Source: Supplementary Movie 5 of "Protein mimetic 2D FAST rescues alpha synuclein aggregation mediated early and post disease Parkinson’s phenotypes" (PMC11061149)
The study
The authors make synthetic small molecules (oligopyridylamides) and test whether they affect aggregation of α-synuclein, the protein that clumps in Parkinson's disease, in test tubes, human cells and C. elegans.

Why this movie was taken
It belongs to a set comparing worm movement on day 3 and day 8 in healthy wild-type N2 worms, untreated NL5901 worms and NL5901 worms given the compound NS163. This one shows NL5901 worms, which carry human α-synuclein fused to YFP in the body wall muscle, treated with 50 µM NS163 on days 2 and 4 and filmed on day 8. The view is a single panel of several whole worms, dark on a blue background; it appears to be transmitted light, so the blue is not a marker and YFP is not shown. In the motility assay worms were kept at 20 °C in liquid medium with bacteria as food and FUDR to block reproduction; whether this clip was filmed in those wells is not stated. Frame interval, playback speed and scale are not given.

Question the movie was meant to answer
How do NS163-treated NL5901 worms move on day 8?

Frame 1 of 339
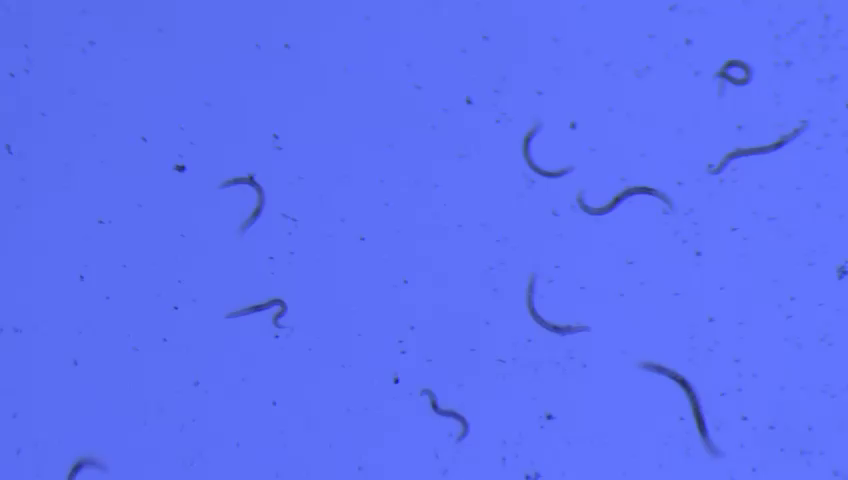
These are whole NL5901 worms, whose body wall muscle carries human α-synuclein fused to YFP. In C. elegans, that muscle runs in dorsal and ventral strips beneath the cuticle. Cholinergic motor neurons excite one side while GABAergic neurons relax the other, so the body bends; in liquid, healthy worms typically thrash, swinging between C shapes about once or twice a second. In this strain, α-synuclein is known to form inclusions with age as movement declines. The experiment asks how well the muscles still drive bending on day 8 after NS163, a compound tested for effects on that aggregation. Movement is an indirect readout: aggregates are not visible here, and ageing or neural effects could also alter it.

About ten worms, one partly out of view, hold a mix of postures, so the population is not collapsed into one rigid form. Several are bent into smooth C shapes, as expected mid-thrash; others form an S, a sharp hook near one end or a tight coil, and one is nearly straight. The larger worm's blurred ends suggest that they are sweeping during the exposure, though defocus could look similar. These bends fit working muscle, but a single frame cannot separate active strokes from held postures or give a thrashing rate.

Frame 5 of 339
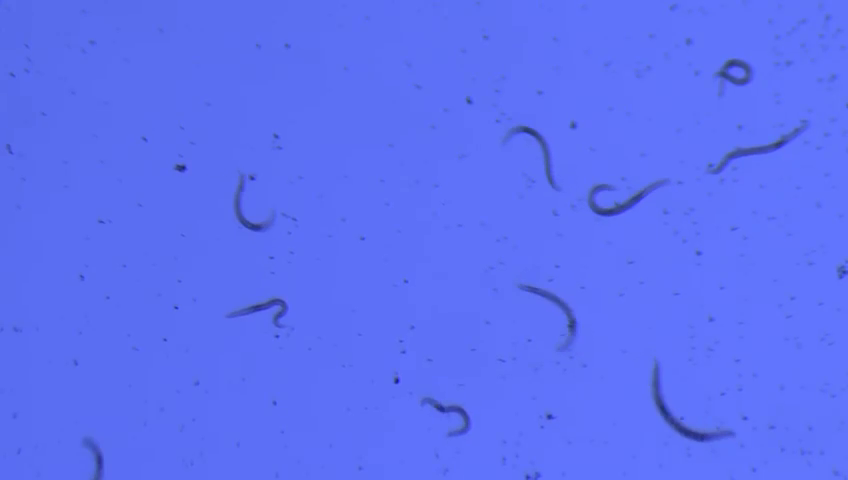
Five worms, including the larger one and the one partly out of view, are actively thrashing: each reverses its bend from a C or shallow arc towards the opposite C. The dorsal and ventral muscles are therefore still taking turns to shorten, and the larger worm's blurred ends are now better explained by sweeping. The reversal travels along the body. In the worm above the larger one, the lower end curls the new way first while the other end keeps the old curve, giving a brief S before the new C. This fits motor neurons activating successive muscle segments, though I cannot tell head from tail here.

The S-shaped worm tightens one end into a hook as its other end straightens, and the small worm only curls one end further. The coiled, sharply hooked and nearly straight worms hold their postures, but this is too brief to distinguish a pause from paralysis. Motility thus differs between individuals, and without untreated worms it cannot be credited to NS163.

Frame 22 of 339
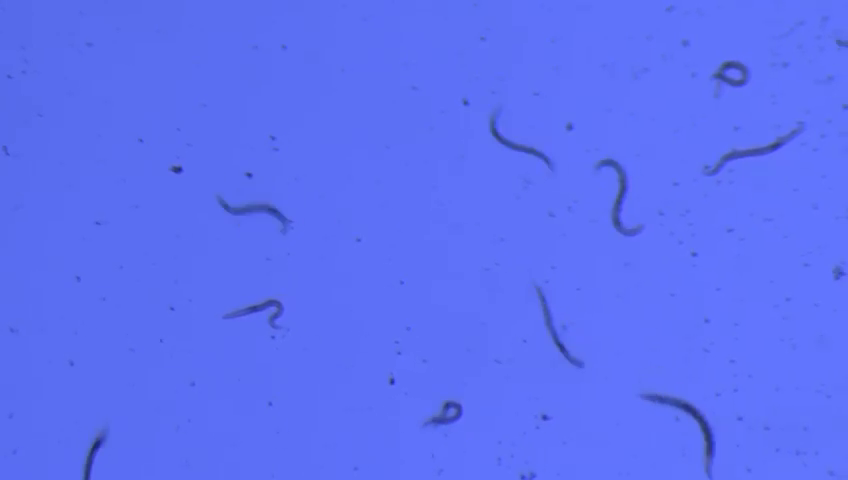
The actively swimming worms keep a repeating rhythm: four of them, including the larger one, swing to the opposite bend, return and start reversing again. Their dorsal and ventral muscles can therefore contract and release repeatedly. The larger worm takes about 11 frames per full cycle, a relative rhythm only, since frame timing is unknown. In the worm above it, the same end leads successive reversals, supporting a bending wave that travels along the body. The partly visible worm also keeps swinging.

The worm described earlier as tightening into a hook almost closes into a loop, then uncurls into an S with its ends bent oppositely. Its deep bend was a slower movement, not a locked posture. The small worm curls into a loop but has not reopened; prolonged contraction on one side or poor relaxation on the other could explain this. The other coiled, hooked and nearly straight worms barely change while their neighbours complete more than a cycle, so a brief mid-stroke pause is less likely, though quiescence and paralysis remain indistinguishable.

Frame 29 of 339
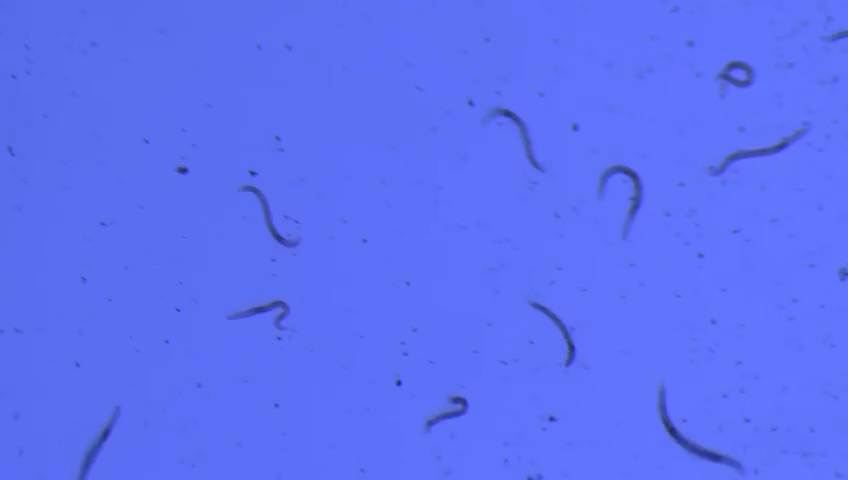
The small worm releases its loop, with its curled end opening into a hook. Its contracted muscle can therefore relax, which weakens the earlier idea of a sustained one-sided contraction and points instead to a slow, deep bend. The slower S-shaped worm becomes a broad C: its upper bend spreads along the body while the opposite bend at the lower end disappears, as expected if muscle activation travels toward that end.

The active swimmers keep their rhythm, with the larger worm taking about five or six frames for a half cycle, consistent with its earlier pace. In the worm above it, the lower end again starts the reversal. Because forward-swimming worms typically send bends from head to tail, the leading end is probably the head, though backward swimming would reverse this.

The upper coiled, sharply hooked and nearly straight worms still hold their shapes, so the population remains mixed: fast swimmers, slower benders and worms not visibly bending.

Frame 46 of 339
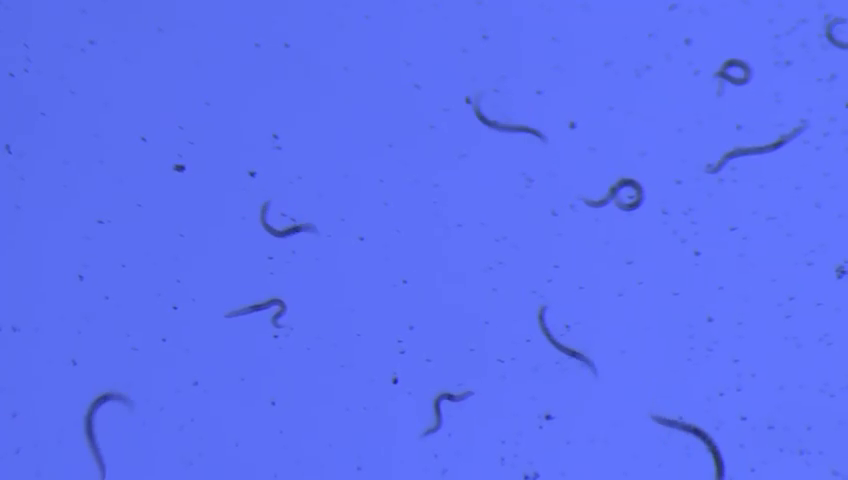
The active swimmers share a similar tempo: the larger worm, both swimmers in the upper half and the lower-left worm each return to a similar bend after about 10 to 12 frames. A similar pace in separate animals suggests that their motor circuits and muscles alternate regularly. A further worm at the upper-right edge also bends repeatedly.

The swimmer above the larger worm looks less regular: it straightens around frame 33, bends again to the same side at 36, then makes a deep opposite C at 42. Bends nevertheless keep arriving about every six frames, and its body looks foreshortened at each of them, so the worm has probably rolled and is bending partly towards and away from the viewer; an aborted reversal is the alternative.

The slow bender curls its lower end into a second loop while its other end bends oppositely, as expected if bends still travel toward the looped end. The small worm unrolls its hook into a shallow S, further evidence that its muscle relaxes.

The upper coiled, sharply hooked and nearly straight worms still hold their postures through another one and a half swim cycles, so their inactivity is sustained, its cause unresolved.

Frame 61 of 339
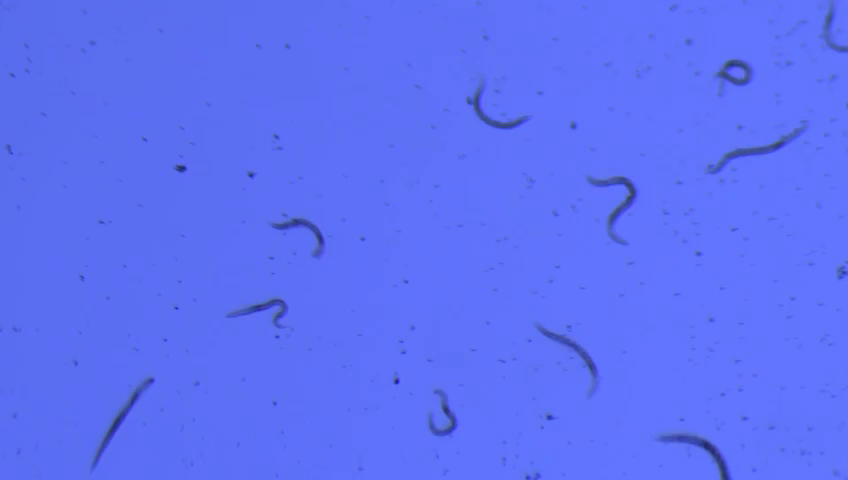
The regular swimmers keep alternating their dorsal and ventral muscles at nearly the earlier tempo, with the two upper swimmers and the larger worm returning to similar bends after about 11 to 13 frames. The swimmer above the larger worm again alternates between clear opposite Cs every five or six frames, so its earlier same-sided bending did not persist. The lower-left worm makes a full C one way, but its return bend is shallower and it is straight at the end; either its stroke depth varies or it has tilted. It has also moved almost wholly into view, advancing toward its upper end.

The slow bender holds its loop for about half the interval, then opens within a few frames into an S. The formerly looped tip now bends the opposite way, weakening the earlier inference that bends travel steadily toward that end; wave direction may have switched. The small worm slowly deepens a hook at its lower end while its upper end swings across, so it still recruits muscle at both ends, but without a fast rhythm.

The coiled, sharply hooked and nearly straight worms remain unchanged.

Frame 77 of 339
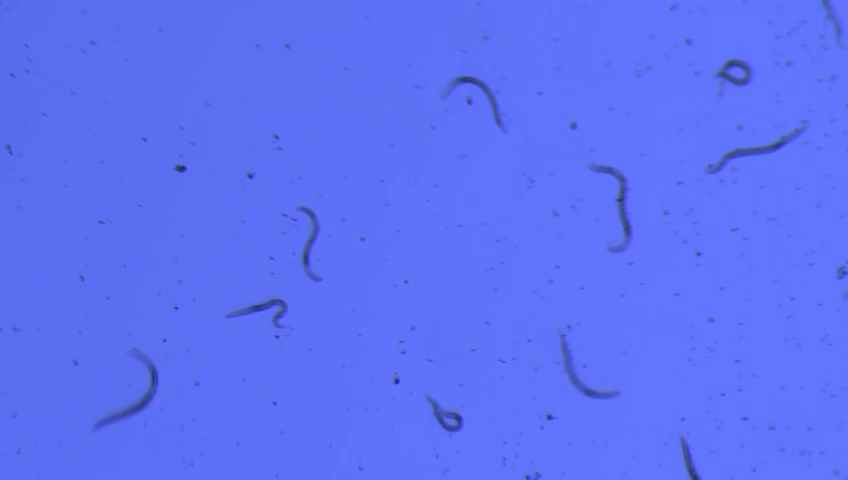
The regular swimmers complete about one and a half more strokes, and the two upper swimmers and the one above the larger worm return to similar bends after 11 to 13 frames. That regularity suggests stable motor drive with no visible fatigue. The lower-left worm, whose return bend had been shallow, now makes full Cs both ways, so muscle on both sides can still contract strongly. Its upper end starts each reversal while the rest keeps the old curve, as expected if activation spreads from that end, probably the head if it is swimming forward.

The slow bender deepens its lower bend, straightens it, then curls the tip the other way, a single reversal that takes most of the interval. The small worm closes its lower end into a loop again as its upper end extends, so deep coiling recurs and is probably a slow motor pattern rather than fixed contraction.

The coiled, hooked and nearly straight worms have now held still for about seven swim cycles, making a brief pause unlikely; prolonged quiescence, paralysis or death remain possible.

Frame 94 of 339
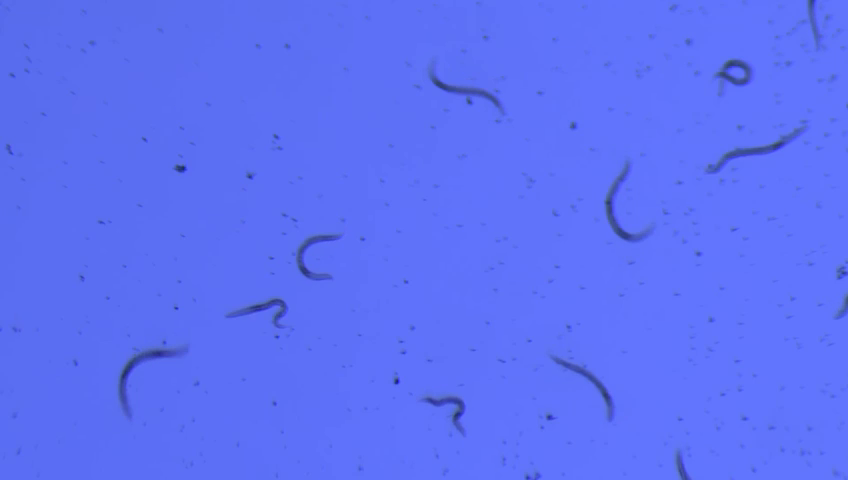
The slow bender now reverses its whole body bend, showing that its muscles can switch sides along most of its length. It holds a C until about frame 85, then within nine frames straightens its lower end, turns that tip the opposite way and forms the reverse C. The upper end keeps its old curve until last, so this bend spreads from the lower end upward. The stroke is not much slower than a regular swimmer's half cycle, so the long hold before it accounts for much of the slowness; probably the motor circuit starts reversals infrequently.

The small worm opens its loop again, then makes several tight bends at once instead of a single swimming C.

The regular swimmers keep their tempo, with the lower-left worm completing full Cs both ways on an 11-frame cycle and one upper swimmer running slightly slower, at about 14. The coiled, sharply hooked and nearly straight worms show no clear bending, so the mixed motility persists.

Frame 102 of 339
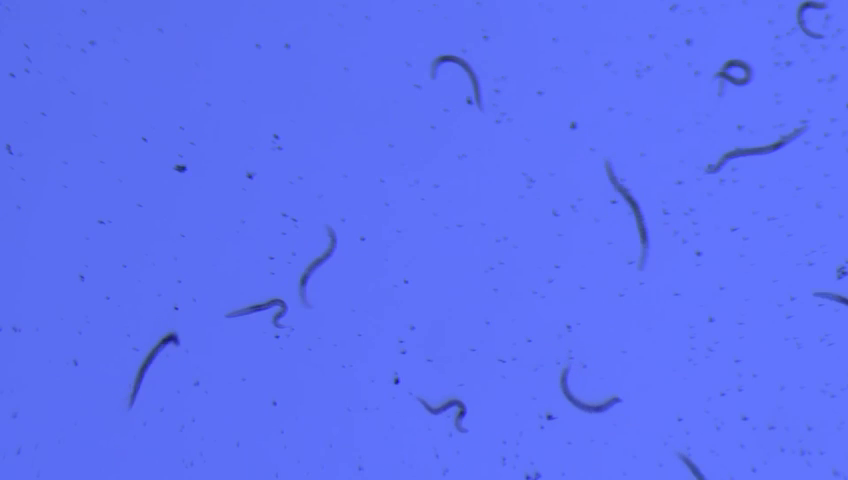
The swimming worms reverse their bends progressively from one end, with each animal keeping a consistent leading end over this interval. The lower-left worm's upper end turns first into its reverse C, then leads again into the return stroke, hooking while the body behind it is nearly straight. The swimmer beside the hooked worm does this from its lower end, passing through a brief S both times. In C. elegans, stretch-sensitive motor neurons are known to help pass each bend backward from the head, so probably these leading ends are heads and that relay still works here.

The slow bender, below the nearly straight worm, holds its new C only until about frame 98, then straightens from its lower end into a shallow S. This shorter hold suggests that its reversals vary in timing rather than always being slow.

The small worm only shifts its tips slightly, keeping several tight bends. The coiled, hooked and nearly straight worms remain still, their cause of inactivity unresolved.

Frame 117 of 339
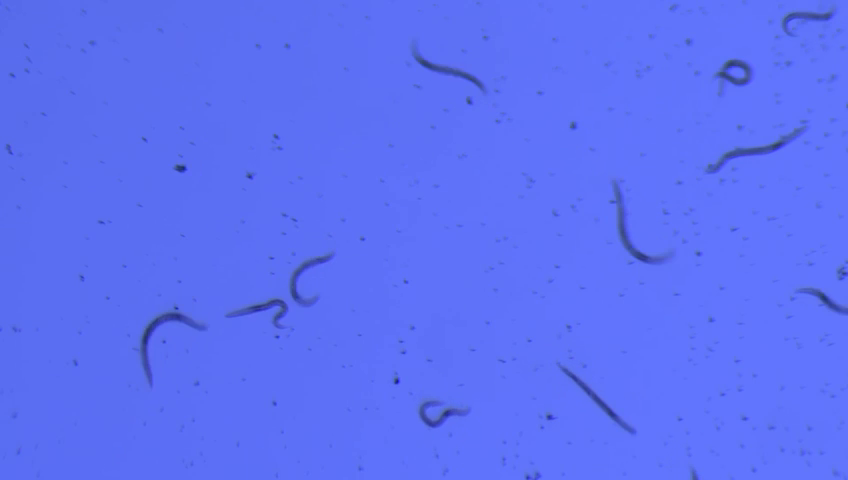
The slow bender, below the nearly straight worm, now swims at the regular pace. From its shallow S it forms a deep C by frame 107, reverses to the opposite bend by 115 and is bending back by 117, a cycle of about 11 frames. Its muscles can therefore contract and relax at full speed, so its earlier holds probably reflected intermittent motor drive rather than weak muscle.

Two regular swimmers seem to pause, but have probably rolled instead. The lower-left worm is nearly straight at 101–109, yet its leading tip darkens and its body shortens by about a fifth at 102 and 107, on its usual five-frame half cycle. The swimmer to the right of the small worm is nearly straight from 112 but shortens at 114–115. C. elegans bends only dorsally and ventrally, so a quarter roll turns each swing towards or away from the viewer.

The swimmer beside the hooked worm touches it around 114–116 and keeps its rhythm. The larger worm leaves view as another swimmer enters opposite. The small worm slowly coils its upper-left end. The inactive worms stay still.

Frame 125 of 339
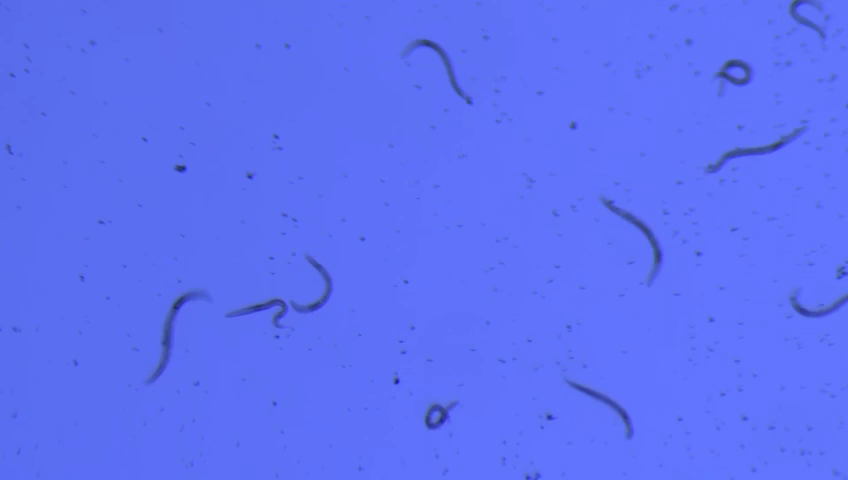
The swimmer to the right of the small worm keeps bending although it still looks nearly straight at times. It is full length and straight at frame 117, shortened and slightly curved at 120–121, full length again at 123 and arched the opposite way by 125, so its bends continue about every six frames. This supports a roll, now turning back, rather than an interruption in motor drive.

The former slow bender keeps its regular pace, deepening its C around frame 120 and then turning its lower end first into the opposite bend. Its recovery now spans more than one stroke. The lower-left worm and the top swimmer again lead reversals from their upper ends, and the swimmer beside the hooked worm from its lower end. These consistent leading ends strengthen the interpretation that motor activation is relayed along each body.

The small worm continues its slow pattern, drawing its coil into a nearly closed loop. The upper coiled, hooked and nearly straight worms still show no bending.

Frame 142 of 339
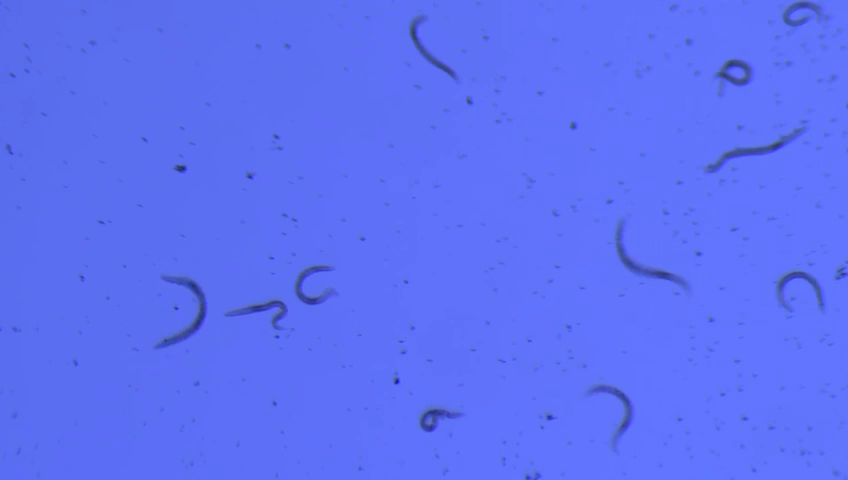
The swimmer beside the hooked worm now pauses while touching it. Its tip meets the hooked worm around frame 126; the body straightens by 131 and keeps a shallow S, in the plane of view and without apparent shortening, through 136. Its lower end then curls first and the rest follows into a deep opposite C by 142. One bend therefore takes about 16 frames instead of six, yet the muscle still works. Contact is a plausible trigger, though the same worm touched its neighbour briefly around 114–116 without pausing, and missed motor drive remains possible. The hooked worm does not visibly respond, but that gentle a touch cannot show whether it is alive.

The lower-left worm makes full Cs both ways by frame 133, then barely bends the other way before repeating the same C. The former slow bender holds a 10-frame rhythm, the top swimmer about 12, and the newcomer at the edge nearby, which comes fully into view by 142, about 11.

The small worm partly releases its loop as its other end extends. The coiled and nearly straight worms stay still.

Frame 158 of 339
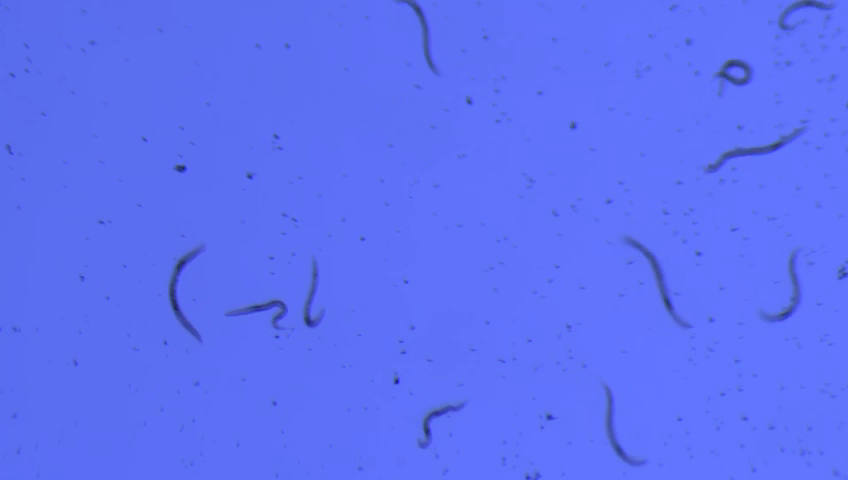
Most swimmers complete one full stroke each way and begin the next, so their motor circuits still alternate the two muscle sides at the established pace. The top swimmer and the two worms below the nearly straight one return to similar bends after about 10 to 12 frames. The top swimmer also advances toward the end that leads its bends. The lower-left worm and the former slow bender likewise move toward their own leading ends, upward and downward respectively, so one fluid current cannot explain it: each worm is driven by its own bending wave.

The lower-left worm bends deeply both ways, so its shallow return strokes are not a persistent weakness. The swimmer beside the hooked worm completes its reversal by frame 150, then stays nearly straight through 155 before its lower end curls first again. Its body keeps almost its full length, so this is probably a second real hesitation; it follows close approach to the hooked worm, so contact or intermittent motor drive could explain it.

The small worm slowly unwinds into an S, with the formerly looped tip now turned the opposite way. The coiled, hooked and nearly straight worms remain still.

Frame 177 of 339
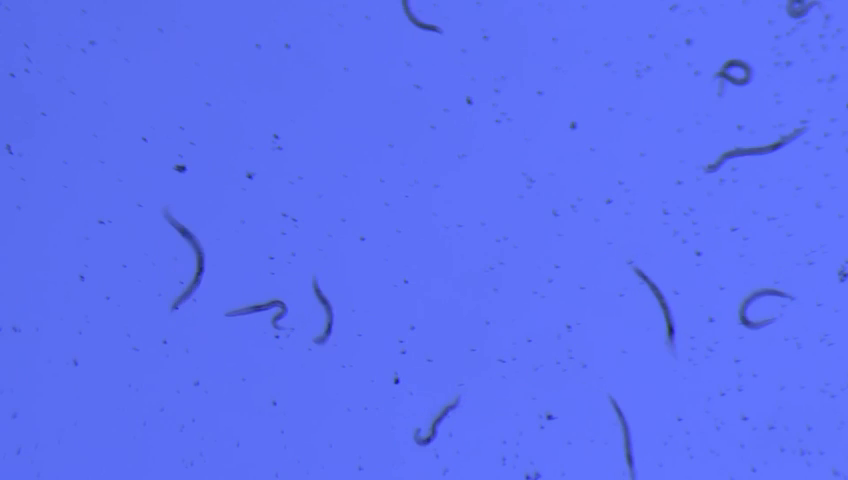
The lower-left worm looks straight from frame 161 to 167 but probably goes on swimming after rolling. At 162–163 its leading tip turns dark and its body looks about a quarter shorter, then full length returns by 166; bending towards or away from the viewer would do this. The event falls on its usual five-frame half cycle, between a C at 158 and a slight bend at 167. Its upper end hooks again by 171, an S passes at 174, and a full C follows by 177.

The swimmer beside the hooked worm resumes a rhythm of about 11 to 14 frames. Its lower tip swings close to the hooked worm around frame 167, yet it reverses without pausing, which weakens contact as the sole cause of its hesitations. The two swimmers below the nearly straight worm keep a 10–11-frame cycle. The top swimmer moves further toward its leading upper end, partly leaving view.

The worm at the upper-right edge folds into a tight ring. The swimmer right of the small worm seems to miss a return stroke after 167, though it is partly hidden. The small worm's lower tip hooks. The three inactive worms stay still.

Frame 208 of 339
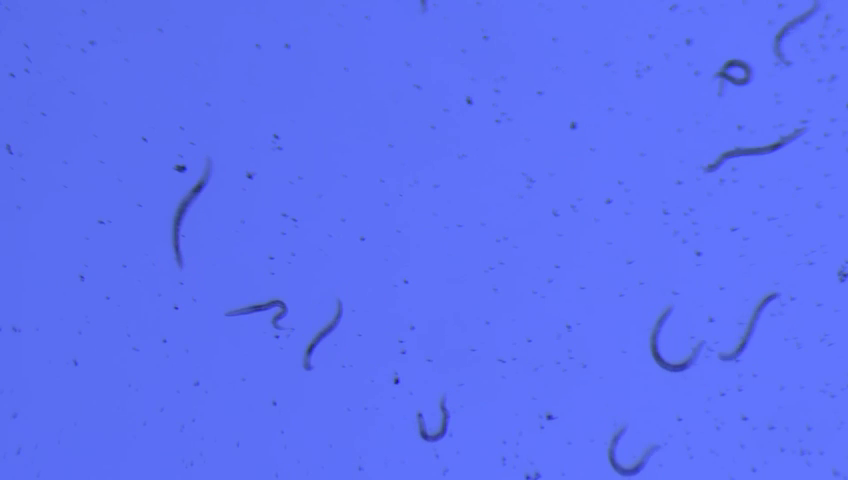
The swimmers still drive both muscle sides, and the alternation carries some of them along. The lower-left worm makes full Cs until frame 187, then often looks shallow or straight, yet it advances by nearly half a body length toward its upper end. At 201 its leading tip darkens and the body shortens, so it is probably bending out of the plane of view. Backward swimming would also carry a worm toward its leading end, but it is known to be brief and infrequent in young adults (PMC4102393), so a lead kept this long is probably the head. The top swimmer has nearly left view, its trailing tip still flicking.

The outer swimmer below the nearly straight worm looks straight from about 187 to 198, but shrinks to half its length with a dark end at 195 and bends visibly again at 200. These fall on its five-frame half cycle, so it too has probably rolled. The swimmer right of the small worm, strongly shortened at 182–187 before a deep U, shows the same.

The ring-shaped worm at the upper-right edge opens by 189 and swims. The small worm's hook spreads into a U. The three inactive worms remain still.

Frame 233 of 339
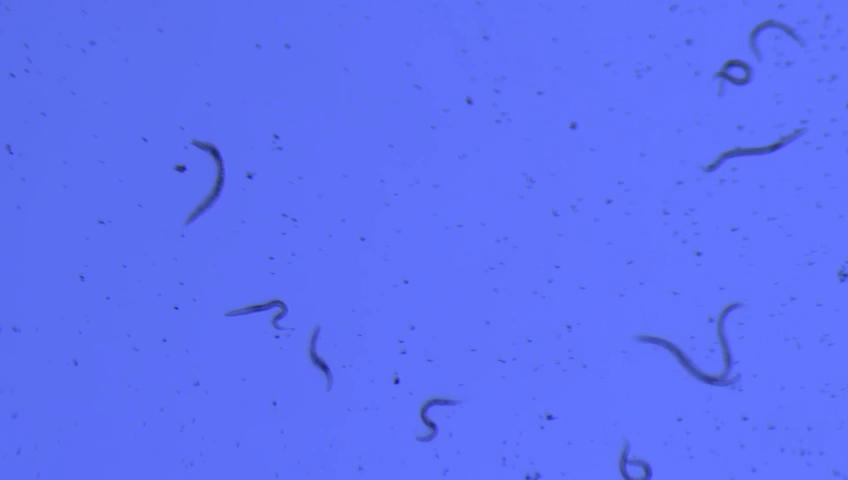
Swimming continues through direct contact between animals. The two worms below the nearly straight one meet around frame 218 and stay touching or crossed to 233, yet both keep reversing, returning to similar bends after about 13 frames. The left-hand one had already slowed from about 10 to 13 frames before they met, so drag from contact cannot be the whole explanation. Crowded C. elegans are known to fall into step by pushing on one another, but these two already had similar tempos, so their similar timing need not mean coupling.

The lower-left worm again bends clearly in view: its upper end hooks first at 216, and full Cs follow both ways by 233, so its recent shallow appearance was not lasting weakness. The swimmer right of the small worm curls into a near-loop at the edge of view, so deep coiling is not unique to the small worm, whose own U opens into an S as one arm reverses.

The top swimmer has left view; such losses can bias the visible group against mobile worms. The coiled and hooked worms stay still. The nearly straight worm makes no swimming bend, but the small hook at its lower tip has gradually opened since the start.

